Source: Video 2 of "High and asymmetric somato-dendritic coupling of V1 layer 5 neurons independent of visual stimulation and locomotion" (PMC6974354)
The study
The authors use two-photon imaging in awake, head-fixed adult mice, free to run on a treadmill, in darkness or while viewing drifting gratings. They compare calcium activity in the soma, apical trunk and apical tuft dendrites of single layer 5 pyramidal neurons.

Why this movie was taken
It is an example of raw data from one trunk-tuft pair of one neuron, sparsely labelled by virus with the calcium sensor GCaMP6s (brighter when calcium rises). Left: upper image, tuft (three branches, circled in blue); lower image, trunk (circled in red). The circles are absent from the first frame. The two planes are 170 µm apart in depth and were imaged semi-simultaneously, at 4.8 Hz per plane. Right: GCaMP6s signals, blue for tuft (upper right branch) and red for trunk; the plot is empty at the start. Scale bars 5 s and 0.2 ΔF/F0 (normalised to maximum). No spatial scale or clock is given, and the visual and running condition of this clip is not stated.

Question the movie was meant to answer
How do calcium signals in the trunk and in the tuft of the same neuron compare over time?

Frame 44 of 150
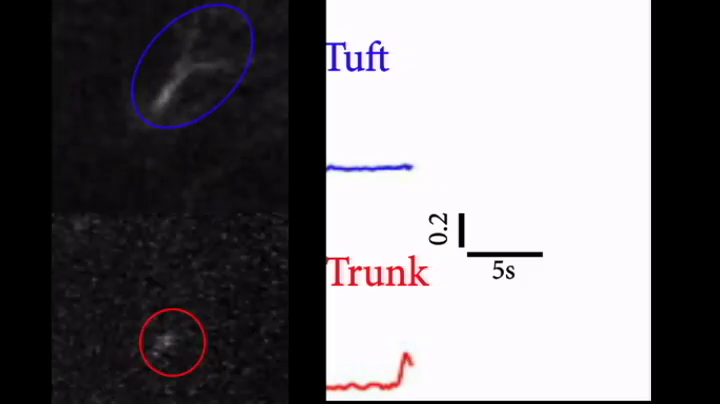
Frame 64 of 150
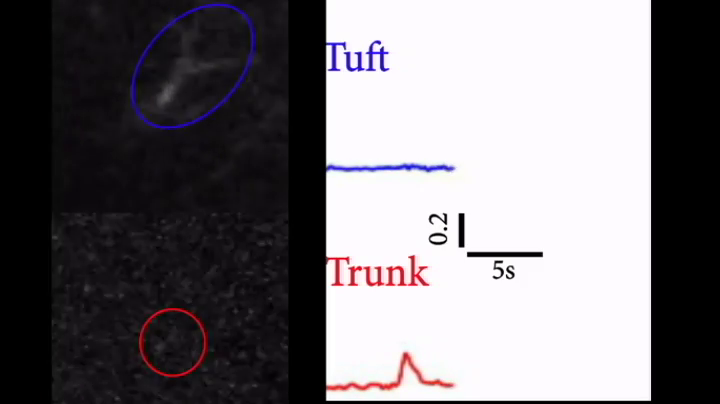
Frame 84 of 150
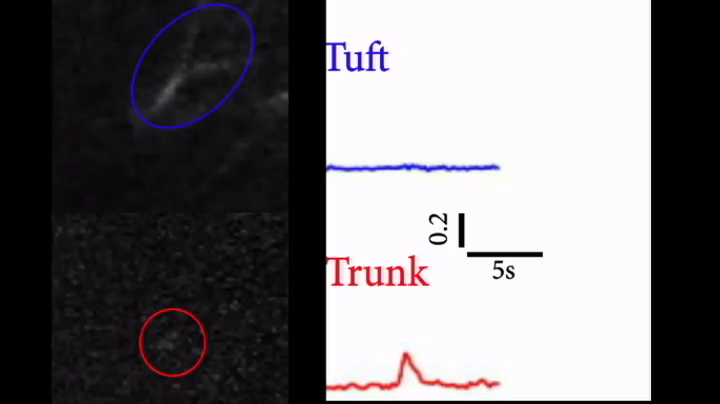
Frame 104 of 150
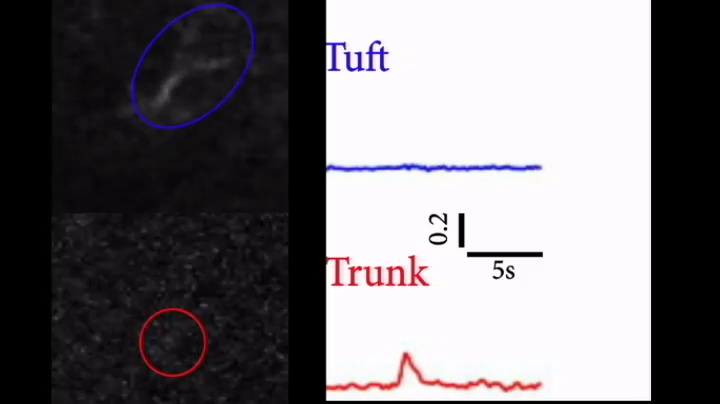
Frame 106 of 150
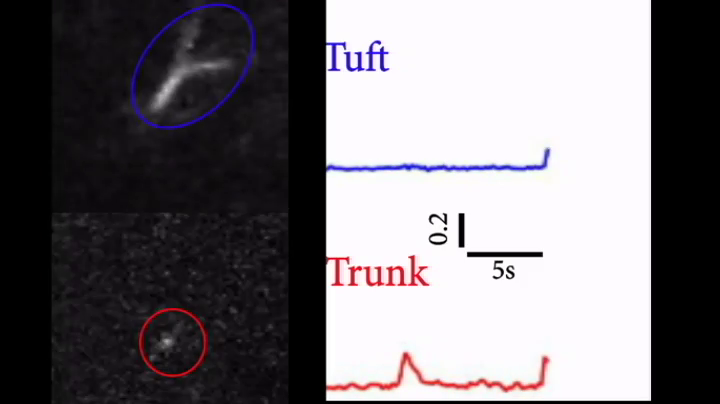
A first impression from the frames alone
The same trunk clears calcium more slowly during a shared event than during a similar-sized trunk-dominated event. Seen: after the trunk-dominated event (peak about 0.2) the trunk trace loses roughly half its rise within about 0.8 s and is near rest by under 2 s. After the first shared event (peak about 0.16, no larger) it still holds about 60% of its rise just over 1 s later. Inference: dendrite thickness cannot explain this, because the compartment and the amplitude are nearly the same. This weakens the notes' view that slow trunk recovery is mainly geometry. Low-rate spikes that keep refilling the trunk but not the tuft, a sustained depolarised state leading to the later events, or slower extrusion could explain it. If so, part of the trunk-tuft decay difference reflects activity rather than clearance.

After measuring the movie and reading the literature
One dendrite, two calcium decays of different speed
In one mouse neuron the trunk dendrite's calcium signal seemed to fade more slowly after one event shared with the outer branches than after one similar-sized event mostly of its own, but the difference between these two events hangs on about four dim images and its cause is untested.

What cannot be tested comes first. The claim compares one solo trunk event (E1, frames 37-56) with one matched shared event (E2, frames 105-116) in one neuron. Spikes were not recorded, and Video 1 has no matched event (0 of 3).

As a reading of the plot, the observation holds. E1 (peak 0.19) keeps 41% at 0.8 s and 12% at 1.2 s; E2 (peak 0.17) keeps 61% and 57%. Pixels agree: tau 0.72 s against 1.43 s, though intervals overlap in one of three ROIs. The clock is consistent with 4.8 Hz.

As evidence for two clearance rates it is weak. The difference is significant (p 0.003-0.03) only with frames 49-52, where E1 drops abruptly. Stop before them or leave them out, and one decay constant fits both events in all three ROIs (p 0.15-0.72). The tuft plane was displaced and slightly dim then, which hints at movement. Yet a movement-tolerant trunk measure keeps the dip, and large shifts at rest do not dim the trunk. Leaving those frames out also lets a small bump at 54-56 lengthen E1. So the dip may be real, noise or motion.

The first reader proposed that low-rate spikes refill the trunk. The tuft does decay fast in E2 (0.60 s), and the trunk does rise at frame 119 while the tuft falls (z 2.1-3.0). The authors' slices give a mechanism: somatic spiking below 50 Hz does not reliably raise distal-dendrite calcium. But no refilling step is shown inside E2: the bump at frame 112 is within noise and absent in the largest ROI. The trunk rise at 125 may be the onset of the next large event, since the planes are sampled at different moments. Refilling remains possible, about 35%; scatter plus a dip is about 45%. Slower extrusion after shared events is less likely, since E3, also shared, falls by about half in 0.42 s, although the much larger E4 is slow (1.56 s).

It is sound logic that thickness cannot make one trunk decay at two rates, but the two rates are not secure here, so the geometry or buffering view is not weakened by this clip.

The paper attributes decay differences to buffering and analyses peaks only. Its Fig. 2C(ii) event 4 plots a similar broad trunk and sharp tuft transient. Of the other figures opened, none tests decay time. Kerlin 2019 fits decay by dendritic segment, not by event. Sorting by tuft participation was not found in print; the authors' 479 trunk-tuft transients could test it.

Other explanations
(a) Extra low-rate spikes refill the trunk, not the tuft, during E2 (about 35%). For: tuft decays smoothly in E2 (tau 0.60 s). Later, trunk rises between frames 117 and 119 (z 2.1-3.0 in 3 of 3 ROIs) while the tuft falls by 2.8. The authors' slice data show somatic spiking below 50 Hz without reliable distal-dendrite calcium (text). Against: inside E2 the supposed re-bump at frame 112 is z 1.2, 0.9 and -0.7 in the three ROIs, so absent in one; E2 without it still gives tau 0.93-1.41 s. The second trunk-only step (124 to 125, z about 3) comes one image before E4 and may just be E4's onset, because the planes are sampled up to about 0.1 s apart. So 1 of 2 later steps is usable, and 0 are shown inside E2.
(b) Longer calcium entry (plateau) or slower extrusion after shared events (about 10%). For: E4 trunk tau 1.56 s. Against: E3, also shared, first falls quickly; the tuft in E2 is fast.
(c) Different spike pattern before the peak, or indicator nonlinearity (about 10%). E1 climbs over about four images (frames 37-41), E2 in one. No test possible.
Neighbour contamination: no support; signal stays at the trunk spot.

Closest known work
Nearest opened: PMC6974354 (source): same recording, similar broad trunk transient in Fig. 2C(ii), low-rate spikes seen in soma but not distal dendrite; decay not compared by event type.
PMC6821494 (Kerlin 2019, opened by keyword): fits each segment or spine its own amplitude and decay; treats soma-dendrite decay difference as a property of place, not of event.
PMC8060029 (opened by keyword): GCaMP6 with recorded spikes in layer 2/3 somata; rise and decay for 1-5 spikes, amplitude variability beyond shot noise; not trunk.
PMC5504123: abstract only, not opened. Beaulieu-Laroche 2019 was not found in the search, so known only by citation.
Left as new: sorting trunk decay by whether the tuft joins. No paper found doing it (nine searches; titles and abstracts only), but this clip cannot establish it.

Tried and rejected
Duplicate frames removed. Clock checked. Plot drawing: effect also in raw pixels. Three ROI radii: effect in all, weak at 6 px. Lateral motion: movement-tolerant ROI keeps the dip. Dip test: without frames 49-52 the difference is lost. Re-bump at frame 112: not more than noise and absent in the 14 px ROI. Deconvolution: refilling inputs appear only if the short tau is assumed, so not independent evidence. A check's Monte Carlo used a threshold above the measured mean (21.8 against 21.2), not relied on. Fig. 3B digitisation not attempted, too coarse. My first version called the observation confirmed and refilling about 60% likely; a check does not support that.

